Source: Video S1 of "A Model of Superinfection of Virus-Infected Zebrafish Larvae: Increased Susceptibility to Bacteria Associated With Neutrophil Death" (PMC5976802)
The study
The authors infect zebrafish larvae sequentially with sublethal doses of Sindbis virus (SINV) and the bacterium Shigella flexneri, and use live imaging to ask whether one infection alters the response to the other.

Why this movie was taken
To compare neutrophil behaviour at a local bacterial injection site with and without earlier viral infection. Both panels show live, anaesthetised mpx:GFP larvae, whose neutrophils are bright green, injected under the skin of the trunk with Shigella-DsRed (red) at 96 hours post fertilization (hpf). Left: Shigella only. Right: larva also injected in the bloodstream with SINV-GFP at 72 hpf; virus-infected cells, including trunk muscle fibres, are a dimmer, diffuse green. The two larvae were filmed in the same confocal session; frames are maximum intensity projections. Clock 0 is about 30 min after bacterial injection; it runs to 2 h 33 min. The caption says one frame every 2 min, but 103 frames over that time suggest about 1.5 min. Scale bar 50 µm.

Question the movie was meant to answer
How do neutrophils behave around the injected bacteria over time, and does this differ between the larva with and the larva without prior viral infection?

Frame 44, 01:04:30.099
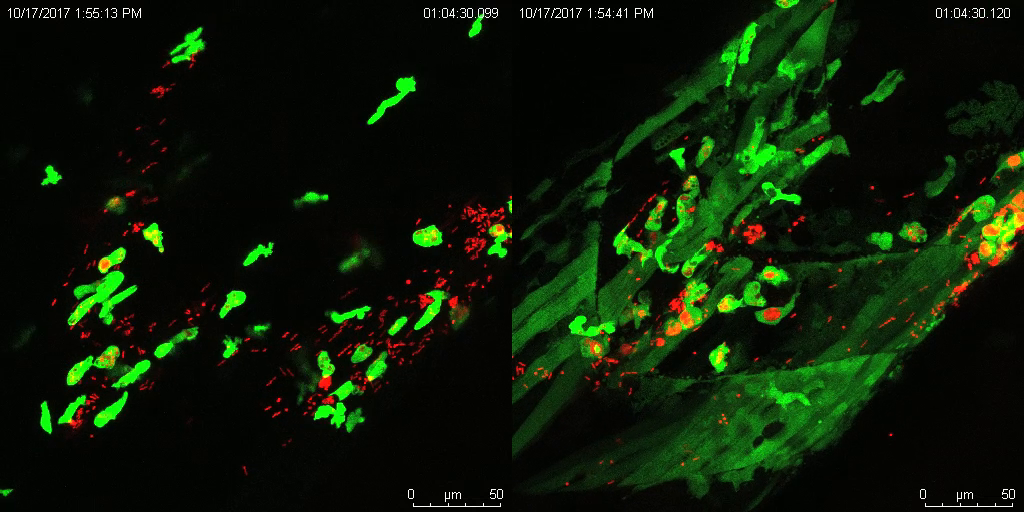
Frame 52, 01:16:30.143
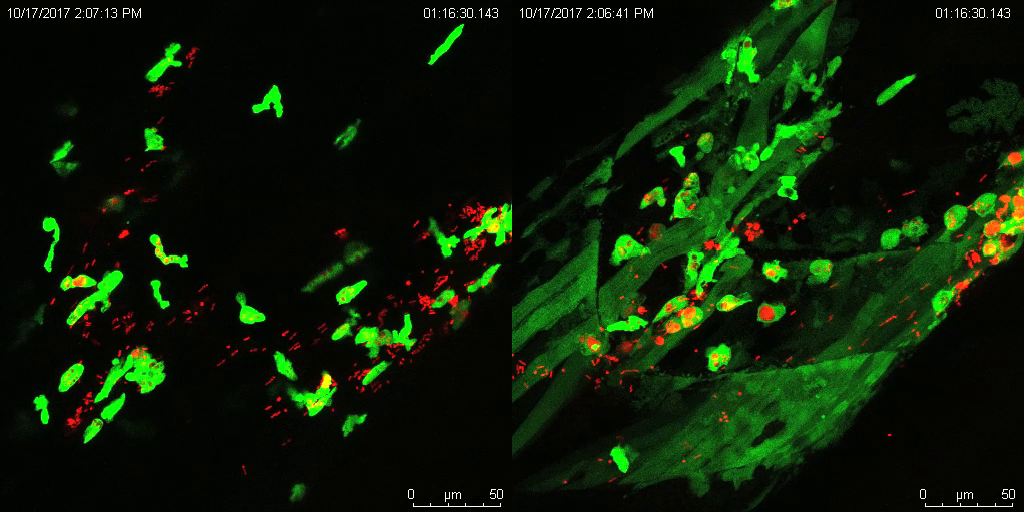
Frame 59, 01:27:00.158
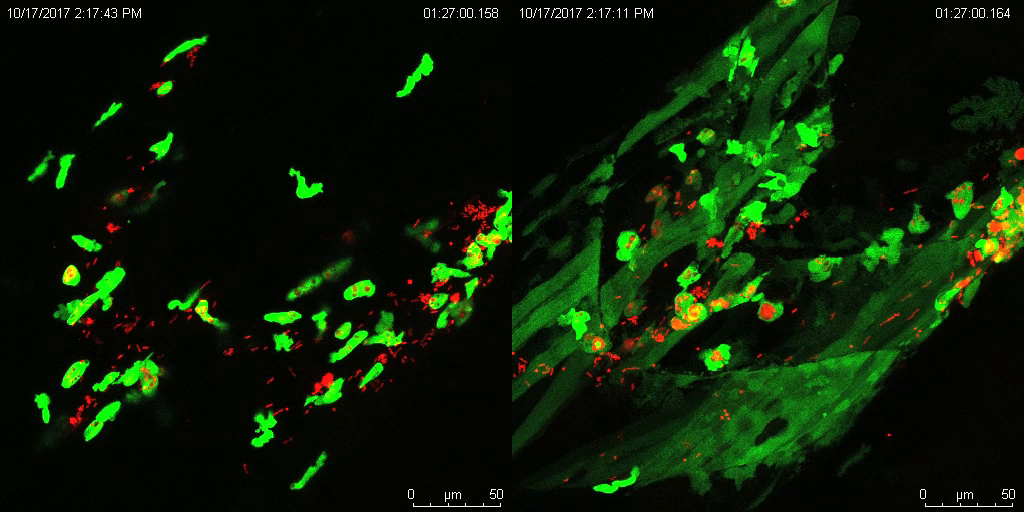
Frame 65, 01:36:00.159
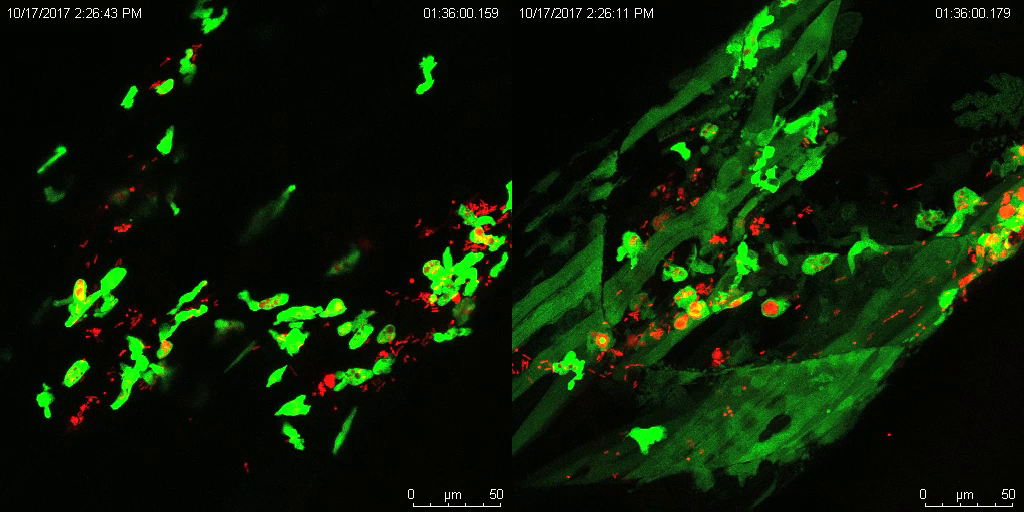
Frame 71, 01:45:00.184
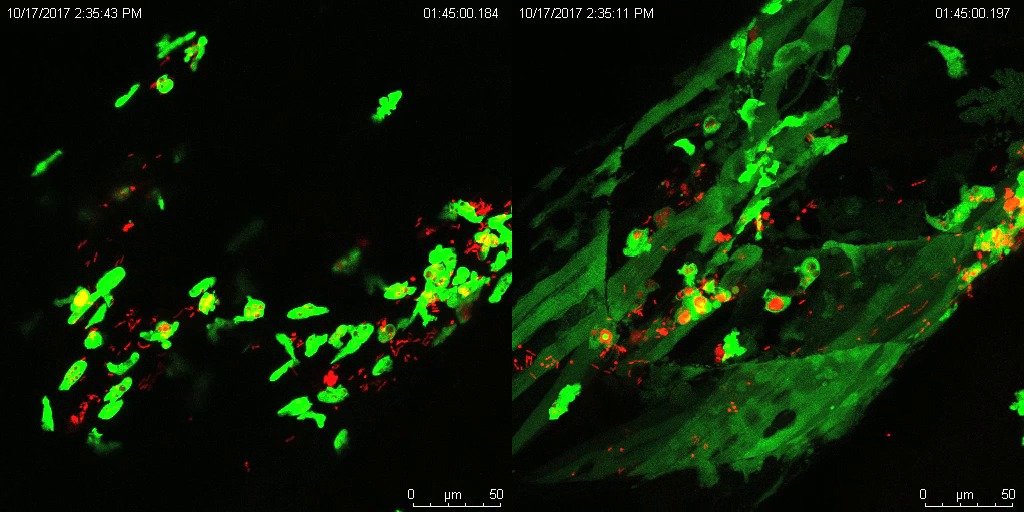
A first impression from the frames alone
At least three neighbouring loaded cells lose GFP almost together. The notes record at least three adjacent cells losing most of their GFP within about 3 min, while a fixed GFP-bright body beside them barely dims. Separate deaths spread over 150 min would rarely coincide like this. Inference: death may pass from cell to cell through released bacteria, toxic granule contents or contact. Alternatives are equal loads ingested at the same time, or one sprawling cell or cell aggregate seen as three.

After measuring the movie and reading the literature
Neighbouring bacteria-filled neutrophils lost GFP almost together
In one virus-then-Shigella larva, one group of at least two and probably three neighbouring bacteria-filled neutrophils lost their green contents within the same 1.5-4.5 minutes, but this single event cannot show whether death passed between them.

What cannot be tested here comes first: there is no death dye, no z-stack, no faster frame rate, and only one such group in one larva. So lysis is inferred and its cause is open.

Neutrophils in larvae already carrying Sindbis virus die after eating Shigella; the paper counts these deaths. The reader noticed three neighbouring loaded cells losing green together. That is real. Bodies A, B and C, about 15 µm apart, hold their green until frame 57 (1 h 24 min), all dim at frame 58 to 0.74, 0.64 and 0.86, reach 0.40, zero and 0.31 at frame 59, and are almost gone at frame 60. Their bacteria remain in place for about 50 min. Muscle brightness, landmarks and drift are steady, and a fragment shed by B is still bright at frame 58, although it too is gone at 59. Focus, bleaching or tissue shift do not explain this. A green halo, which would have supported lysis, was not found.

How many cells? A was followed as a separate body from about frame 31. In 15 of 15 frames before the event a dark gap separates A from B even in the maximum projection. B and C always overlap and may be one cell. So: two cells shown, three probable.

Did death pass between them? The movie cannot say: all three start within one 1.5 min interval. The A-B gap closes in exactly that frame, which could be a trigger, a fusion, or dying cells spreading. Against spread: A and B had touched at frames 38-39 without harm; a red, GFP-poor body lay beside them for tens of minutes; a loaded neighbour 15-30 µm away stayed bright to frame 75 or later. Of seven datable deaths, four lay outside the group, and two of those were also close in time but 46 µm apart, so contact is not needed for close timing. Shuffling gives 0.0004 for the trio and 0.02 for the secure pair, but post hoc, with an incomplete catalogue and a null ignoring shared history. I think shared history most likely (47%), contact-linked death next (25%), chance 18%.

In Video S2 the deaths I could time are minutes apart and not touching. In the Shigella-only panel 0 of 11 candidates was such a collapse.

The source paper reports the deaths, and its Fig. 4C frame falls just after this event; I found nothing there on grouping. The nearest ideas are secondary NET release in vitro and calcium signals between touching zebrafish neutrophils. One unrepeated event: a lead, not a mechanism.

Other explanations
Contact-linked or passed-on death, about 25%. For: the A-B gap closes in exactly the frame both dim (1 of 1 event); uniform shuffling of seven roughly dated deaths gives 0.0004 for the trio and 0.02 for A and B alone, but post hoc, with an incomplete catalogue and a null that ignores shared history. Against: order is unresolved; the bridge at 58 may be a result of dying cells spreading; A and B touched at 38-39 without death; D, a red, GFP-poor body beside them for tens of minutes (taken as a corpse, untested), did not kill them earlier; the loaded neighbour at (635,250), about 15-30 µm away, stayed bright to frame 75 or later; the 38-40 pair was not in contact; nothing similar in Video S2.
Chance, about 18%. The paper plots about 9 deaths per co-infected larva, so pairs close in time are expected; touching ones are rarer.
One cell or fusion, about 8%. B and C could be one cell. A-B fusion at 58 would give one leak, but A and B were unconnected for the previous 15 frames and levels still differ at 58-59.
Artefact (focus, drift, bleaching, codec), about 2%: not supported by muscle, landmarks and retained bacteria.

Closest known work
Nearest opened: PMC5976802 (opened), the same movie: deaths of loaded neutrophils in co-infected fish are reported and counted singly. Left as new: only that 1 group of 2-3 neighbours lost GFP nearly at once.
PMC10980821 (opened, passages): neutrophil-like cells releasing NETs trigger secondary NET release nearby, spatially restricted; same idea of density-dependent spread, but in vitro and a different readout.
PMC7372224 (opened, passages): calcium alarm signals pass between touching neutrophils at zebrafish wounds; a signal passes, not death.
PMC5507465 (opened, passages): neutrophil death in septin-depleted zebrafish with Shigella, reduced by anakinra; no synchronous groups in passages read.
PMC3764221 (opened, passages): a Shigella-loaded macrophage loses its label on death; neutrophils engulf dead infected cells; single cells.
PMC8298094 (opened, passages): single pioneer neutrophils die lytically with chromatin release in zebrafish; not groups.
PMC5319838 (title and abstract opening only, not opened): serial killing of macrophages in M. tuberculosis infection; sequential, not synchronous.

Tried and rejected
Whole-panel focus or brightness change: muscle GFP flat, landmarks sharp. Local shift: 1.2 px or less. Green halo as proof of lysis: came out negative; no clear rise around the cells, and the A-B gap rise from 10 to 25 is mostly A's protrusion. Single sprawling cell for all three: rejected for A versus B before frame 58, not for B versus C. Automatic collapse detector: many false hits from migrating cells in both panels, so its counts were not used; candidates were judged by eye. Frames 38-40 pair (702,298 and 753,231): 46 µm apart, gradual, not touching; not a repeat, and counts against contact being needed. A full death catalogue in the crowded clusters was not achieved, so the shuffle test is only indicative. Not run: order of death within a frame, and load per cell at uptake.

